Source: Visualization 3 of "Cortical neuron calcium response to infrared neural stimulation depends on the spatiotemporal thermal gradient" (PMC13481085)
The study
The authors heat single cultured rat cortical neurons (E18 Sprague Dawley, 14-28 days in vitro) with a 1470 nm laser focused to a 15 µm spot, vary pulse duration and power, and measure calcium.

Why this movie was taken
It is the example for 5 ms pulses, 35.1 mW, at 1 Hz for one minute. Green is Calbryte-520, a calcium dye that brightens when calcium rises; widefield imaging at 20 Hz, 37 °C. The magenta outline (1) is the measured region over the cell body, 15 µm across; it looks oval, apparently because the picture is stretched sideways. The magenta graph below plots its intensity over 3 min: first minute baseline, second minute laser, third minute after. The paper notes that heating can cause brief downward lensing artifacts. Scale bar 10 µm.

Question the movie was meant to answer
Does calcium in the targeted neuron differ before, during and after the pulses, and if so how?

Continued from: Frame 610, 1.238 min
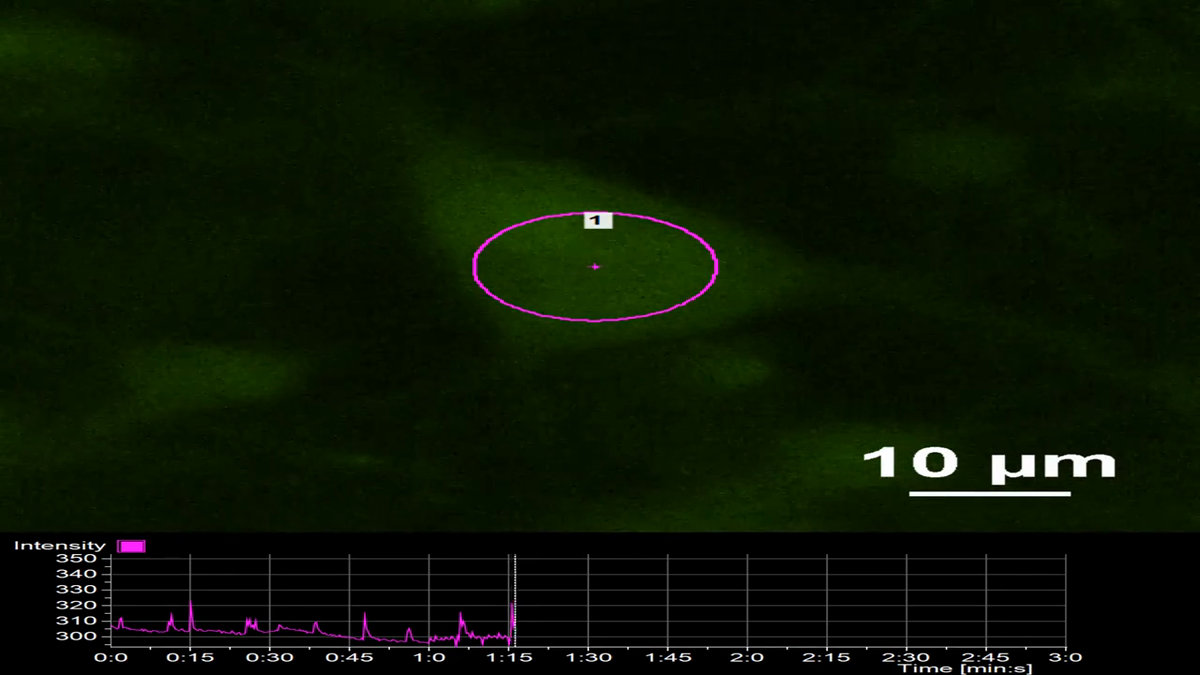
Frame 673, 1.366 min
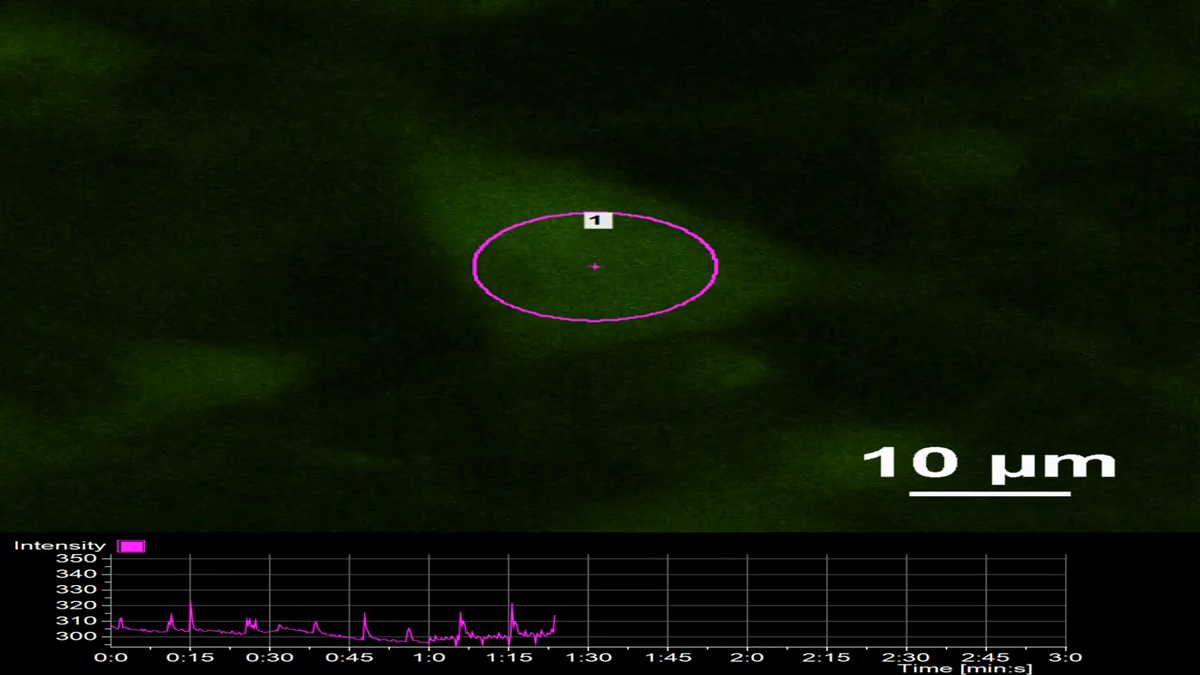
The neuron clears most of its largest calcium rise while pulses continue, then joins a third network burst of the laser minute. From about 321, the signal drops steeply within about a second, then eases toward 300 over the next few seconds. Extrusion and uptake into stores therefore still work under repeated heating. The slower tail may be calcium trickling out of buffers or mitochondria, or small further entry with each pulse.

Near 83 s the trace climbs abruptly to about 313, perhaps not yet its peak, and the surrounding field brightens at the same moment. The gap of about 8 s again falls within the baseline range, so shared synaptic drive remains the likely cause.

Between bursts the jitter persists, with another brief dip to about 295 near 80 s. The dips now fall at 65, 70, 75 and 80 s, an even spacing expected when 1 Hz pulses beat against the plotted sampling. They are therefore probably locked to the laser, and their immediate recovery fits thermal lensing, known to cause such sharp dimming (PMC13557455), rather than calcium loss.

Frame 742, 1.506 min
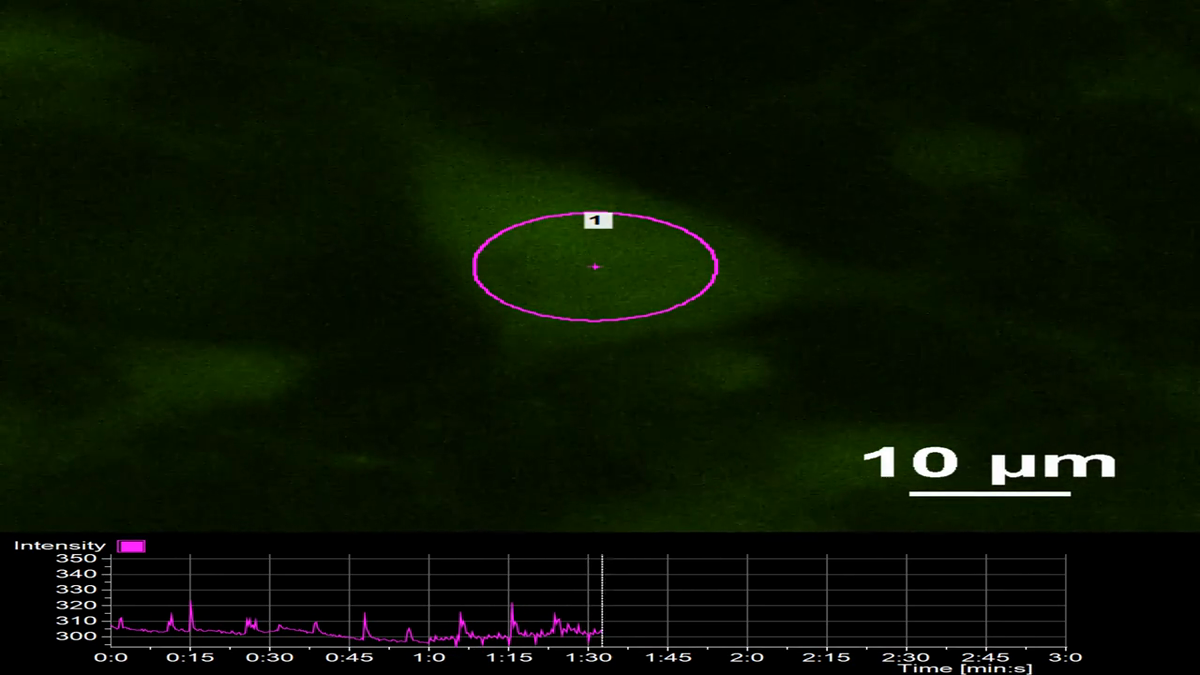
The neuron lets its third burst of the laser minute decay slowly, and calcium settles above its pre-laser level. The rise peaked near 313-314 and the soma brightened clearly more than the spaces around it, unlike most earlier bursts, in which soma and surroundings rose about equally. It then fell through a shoulder near 306-308, and a small rise to about 308 followed near 88 s. The surroundings had already returned to rest, so these later bumps belong to the heated cell: perhaps a few extra spikes or pulse-linked calcium entry.

The signal now holds near 303, against 296-297 just before the pulses. The lift is confined to the middle of the soma, while the cell's own dendrite base and the neighbours have faded by 1-4 percent. Neither bleaching nor a general focus or background change produces that pattern, so calcium in the heated soma has probably crept up, each pulse or burst adding a little faster than pumps and stores remove it.

Another brief dip, near 90 s, keeps the 5 s spacing and recovers at once, again favouring lensing. About halfway through the pulses, the neuron is neither silenced nor bursting once per pulse.

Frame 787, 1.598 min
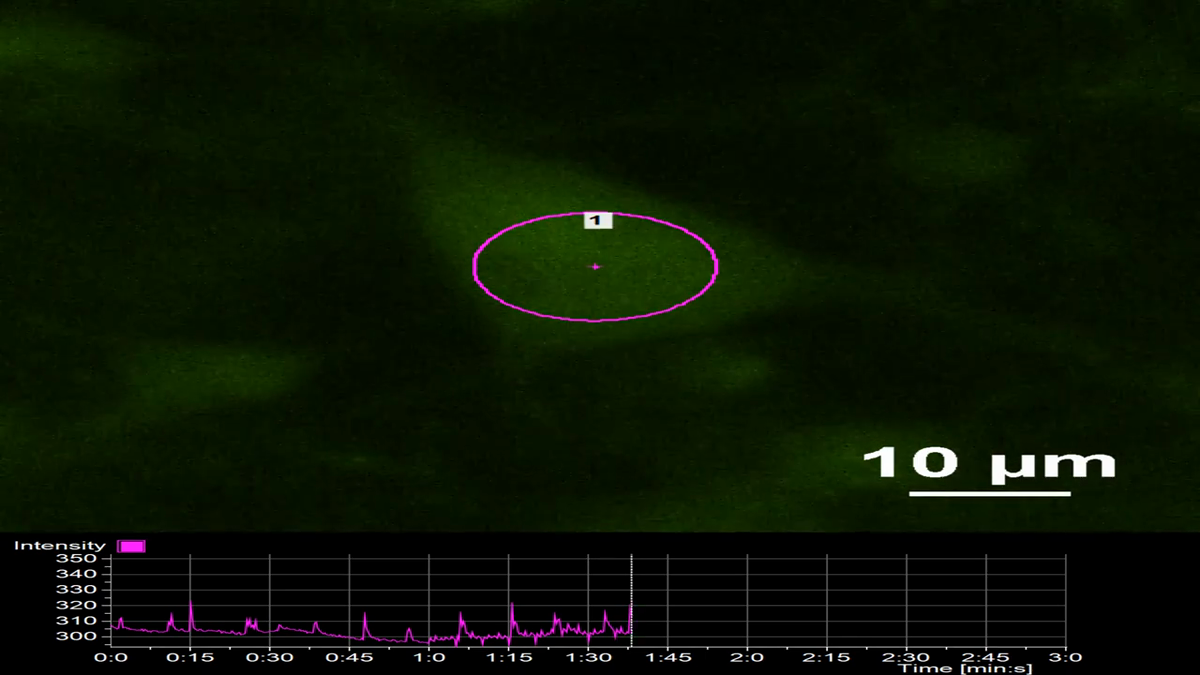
The network fires two more bursts as the pulses continue, the second still under way. The neuron's calcium jumps to about 316 near 93 s with a strong brightening of the whole field and decays over about 2 s. After a brief dip to about 300, on the same 5 s schedule, and a small bump to 306-307 near 96 s, it climbs steeply from about 302 to 320 at 98 s. This time the field brightens only weakly, about half as much as the soma.

That makes five burst-sized rises in about 38 s of pulsing, a rate close to the baseline's eight per minute, so the pulses have not clearly changed how often the network bursts. Nor have the bursts in the surrounding field grown beyond the baseline range. Where the heated soma now rises more than its surroundings, as at 98 s, heating may be adding spikes or calcium entry in this cell, but this varies from burst to burst and is not proof.

The level between bursts holds near 302-303 rather than climbing further, so calcium entry and removal may have reached a new balance.

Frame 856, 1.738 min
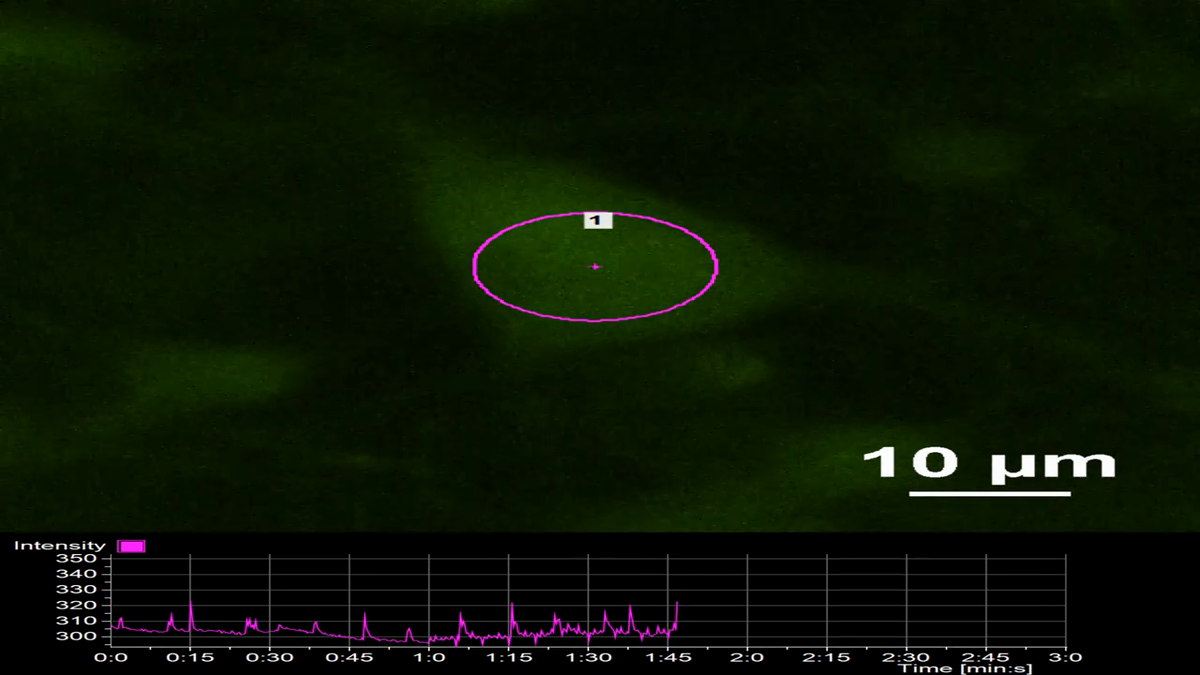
The neuron clears its fifth burst of the laser minute, then joins a sixth. From 320, calcium drops within about 2 s to 303-304, so rapid removal still works after some 40 pulses. Near 107 s it jumps to about 322, roughly 20 counts up, and the peak may still be to come. The surrounding field brightens too, but clearly less than the soma.

The 8-9 s gap keeps the burst rate near the baseline's eight per minute, so the network probably still sets the timing. The extra brightness in the soma suggests that shared input now triggers more calcium entry in the heated cell. A small rise to about 309 comes just before this jump. Pulse-linked calcium entry or depolarization might be tipping a nearly ready cell over threshold, but a baseline event also had a shoulder, so a weak opening spike group is equally plausible.

Between bursts the level stays around 301-304 despite brief dips to 298-300 near 100 and 105 s, again 5 s apart. That supports the balance between calcium entry and removal suggested earlier, rather than progressive overload.

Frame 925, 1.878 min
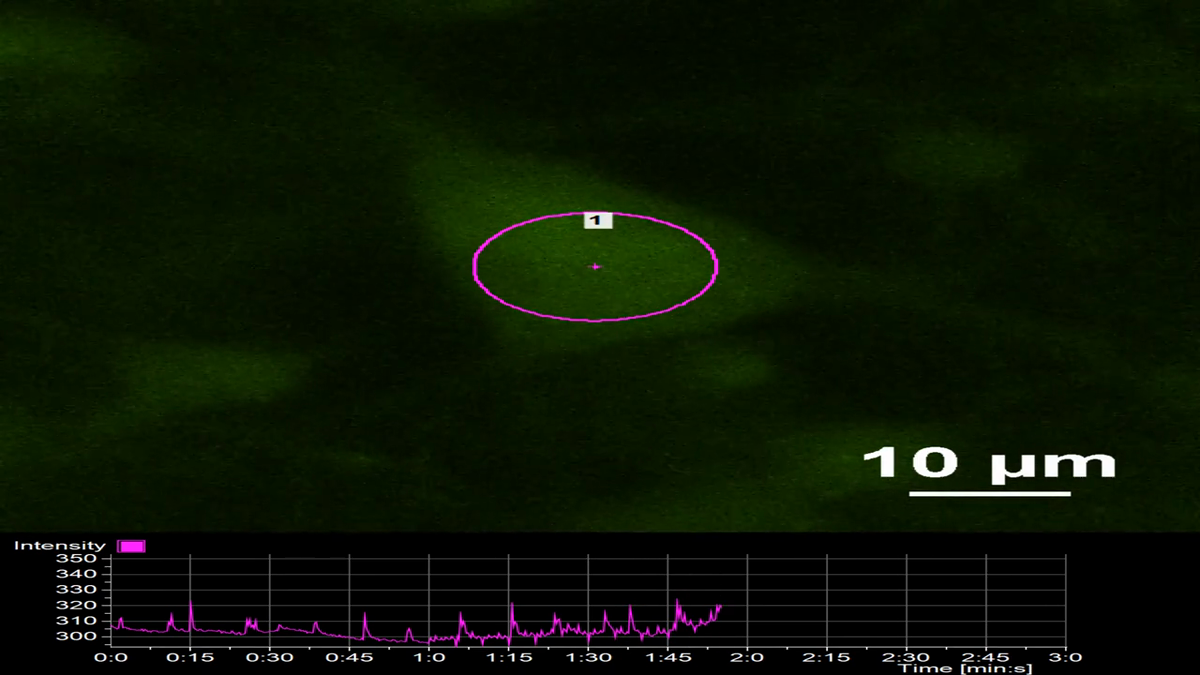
The neuron no longer clears calcium fully between events, and late in the laser minute calcium in its heated soma starts to climb. The sixth burst peaked near 324, the tallest so far, with a second peak near 320 and a smaller one near 315 about a second later, probably repeated spike groups. Apart from a brief dip to about 304, again on the 5 s schedule, the signal stayed near 308-310 instead of returning to 301-304. It then rose to about 317 near 113 s, without any matching brightening around it, and now stands near 320 as another network burst arrives.

The balance suggested earlier has therefore shifted upward. The lift forms a disc about 8-10 µm wide in the middle of the soma, inside the heated spot, while the cell's dendrite base and the neighbours continue to fade. Background light or a general focus drift would not do that. After some 55 pulses, local depolarization, calcium leak or store release is probably outpacing removal. The disc may overlap the nucleus, so nuclear calcium or dye redistribution could contribute. If only the heat of the moment sustains it, the level should fall once the pulses end in about 5 s.

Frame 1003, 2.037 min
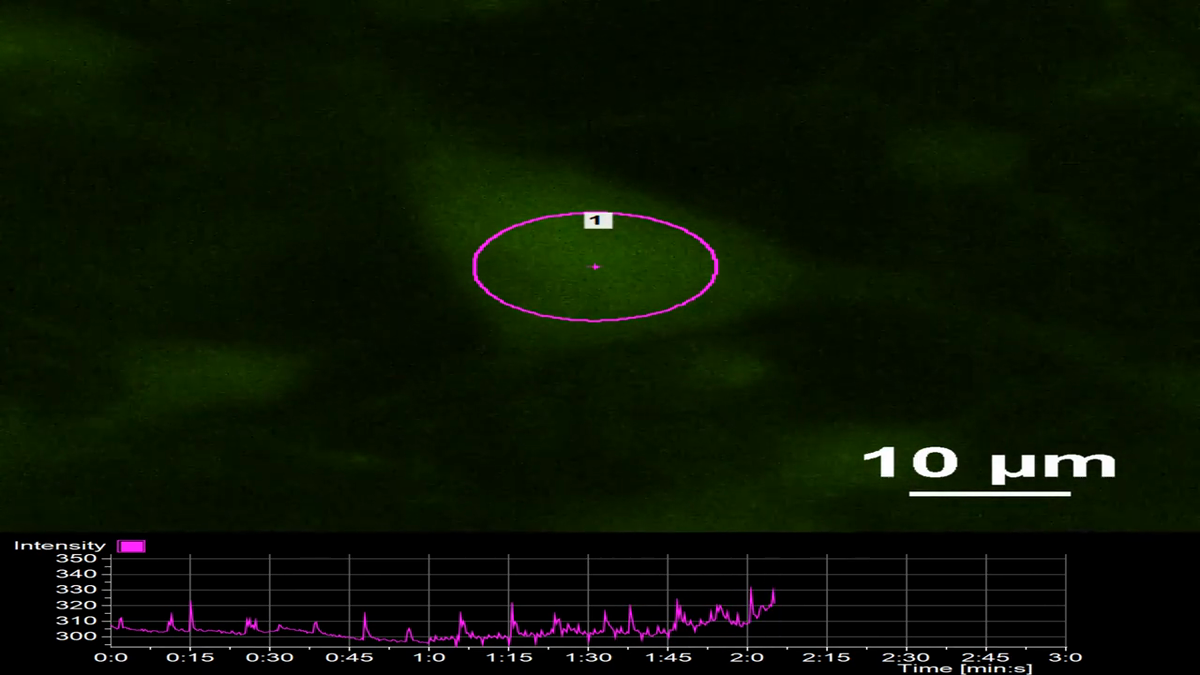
The neuron's calcium stays high as the scheduled minute of pulses ends, then climbs further instead of returning to rest. By the graph's clock, it eases from 320 to about 308-310 with small bumps while the last pulses are due. Just after 2:00 it jumps to about 331, the highest so far, falls to 312, drifts up to 320 within about 4 s, and spikes again to 331.

The two sharp spikes are network bursts, since the neighbours and the spaces between cells flash with both, no more strongly than in the baseline; their record height partly reflects the raised floor. The slow rise between them is different: it appears only in the heated soma, and suggests extra firing, lingering depolarization or store release outpacing clearance there.

The fall expected after laser offset has not come. Heat from a small spot should leave far faster than this, so the lift is not the momentary temperature acting on the dye, and a slower cellular after-effect is likelier. The sharp dips are absent so far, consistent with a thermal origin.

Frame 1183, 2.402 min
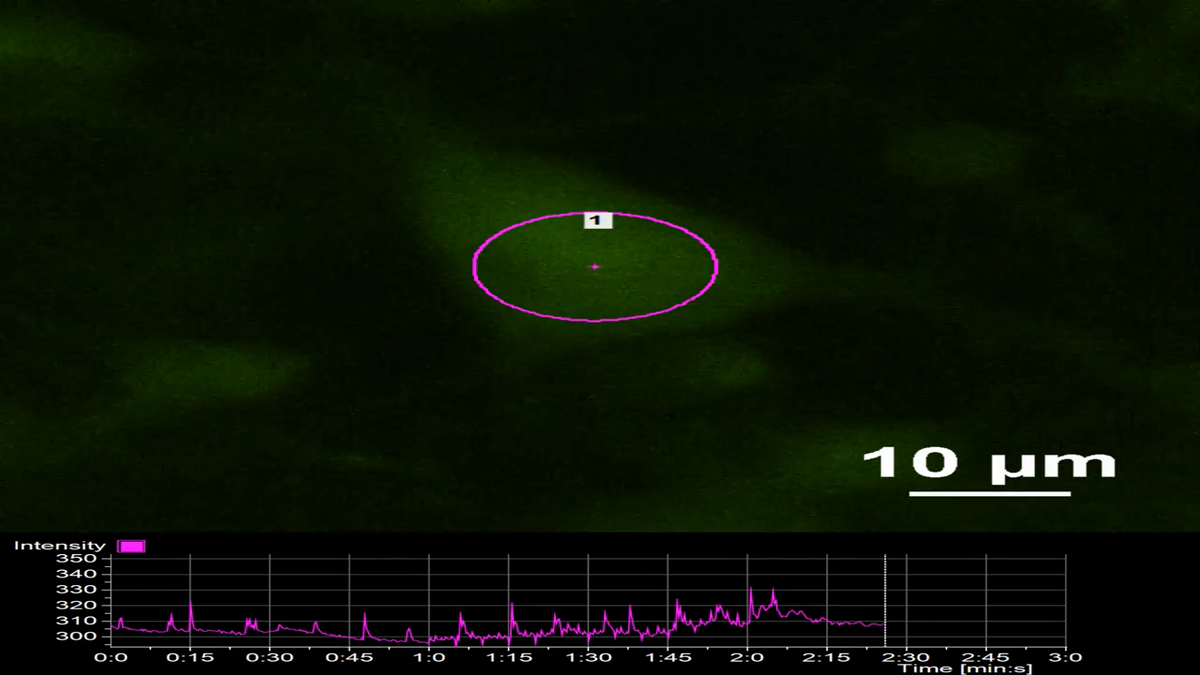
The network stops bursting after the pulses end, and calcium in the heated soma relaxes slowly to a level still above rest. From the second 331 spike at about 2:05, the signal drops within about 2 s to 313-314, swells gently to 317, and eases through a smaller hump to about 307-308, where it holds to 2:26. About 10 counts remain above the pre-laser 296-297.

The rounded humps occur only in the heated soma, with no change around it, so they may reflect scattered firing of this cell or store release against clearance. The quiet is shared: no part of the field flashes for about 20 s, twice the longest baseline gap. Depleted synapses or slower network recovery could explain that better than potassium channels in this one neuron, though one pause could be chance.

The jitter and dips have vanished, which strengthens their link to heating. The lasting lift still sits in the middle of the soma, while the dendrite base and neighbours have dimmed by 6-8 percent since before the pulses. Slow calcium clearance or leak therefore fits better than a focus shift.

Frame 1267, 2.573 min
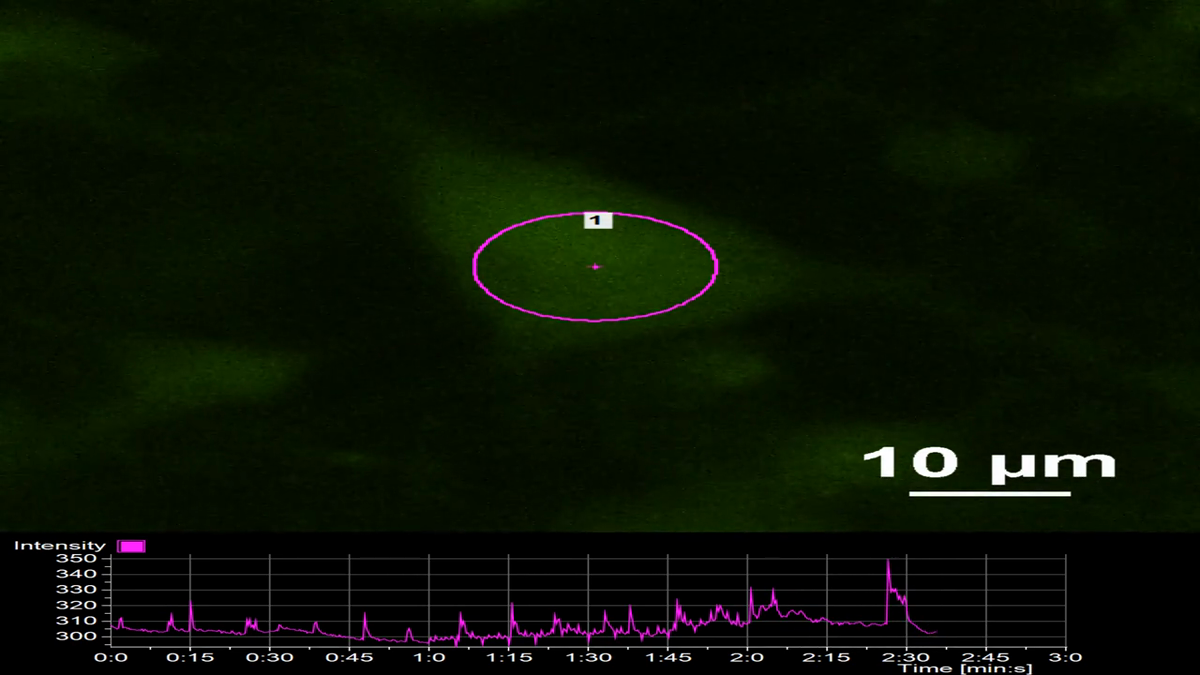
The network ends its long pause with the strongest burst of the recording, about 26 s after the last scheduled pulse. Near 2:26 the neuron's signal jumps from about 308 to 349, roughly 41 counts, nearly twice any rise during the laser minute. The whole field flashes with it, including the dendrite base, the neighbours and the spaces between cells, so this is a shared network burst rather than a response of the heated cell alone. The upper-right neighbour then brightens sharply on its own about a second later, apparently firing late within the burst.

The soma drops to about 330 and stays between 330 and 322 for about 3 s while the surroundings also remain bright, so continued network firing probably keeps admitting calcium. Synapses that refilled during the pause could make such a burst unusually strong, though a delayed effect of heating remains possible.

Near 2:30 calcium falls steeply, then eases to about 302, below the 307-308 before the burst. Part of the lift in the heated soma has therefore cleared. Strong calcium entry may have stimulated the membrane pumps, which calmodulin activates in other cells.

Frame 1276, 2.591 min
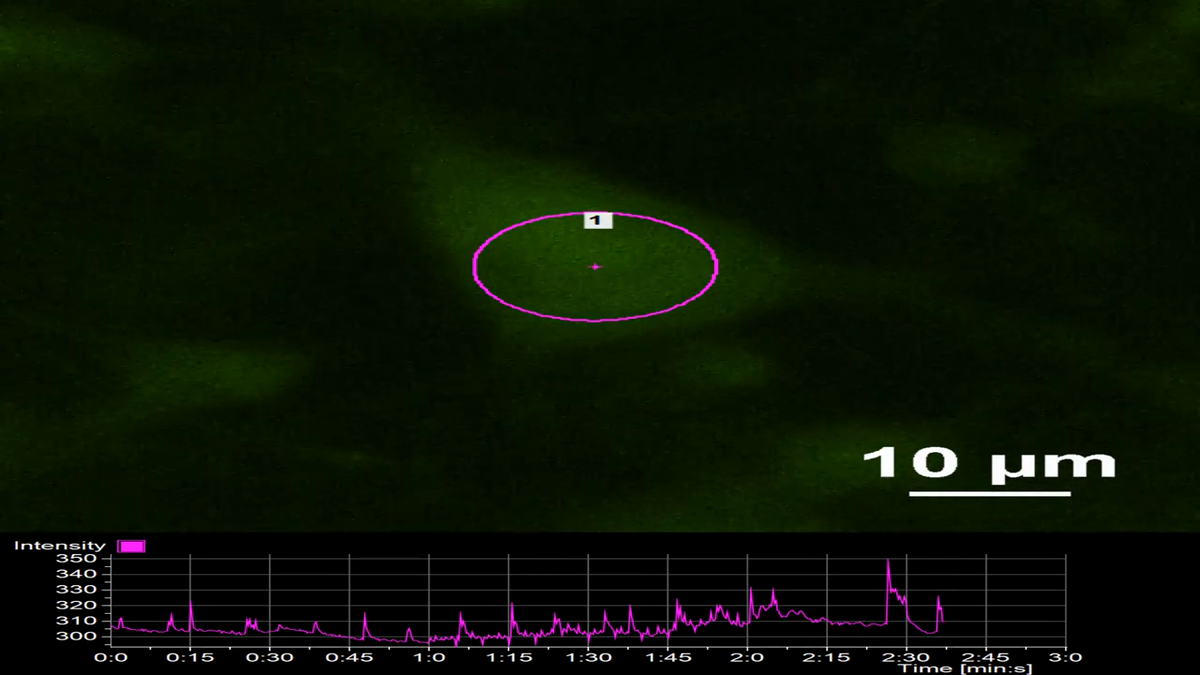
The network bursts again about 9-10 s after its record burst, without any heating. The neuron's calcium climbs from about 302 to 325 near 2:36 within about half a second, then drops to about 309 in about a second and is probably still falling. So steep a rise fits voltage-gated entry during a compact group of spikes better than slow store release or leak. The neighbours and the spaces between cells brighten at the same time, nearly as much as the soma, so the drive is again shared and part of the rise is out-of-focus light.

This event has no plateau, unlike the previous burst, so network firing probably stopped quickly, and the fast decay shows that pumps and stores again clear calcium efficiently. The field's brightening lies within the range already seen before the laser, so this burst by itself gives no sign of lingering excitability in the heated cell.

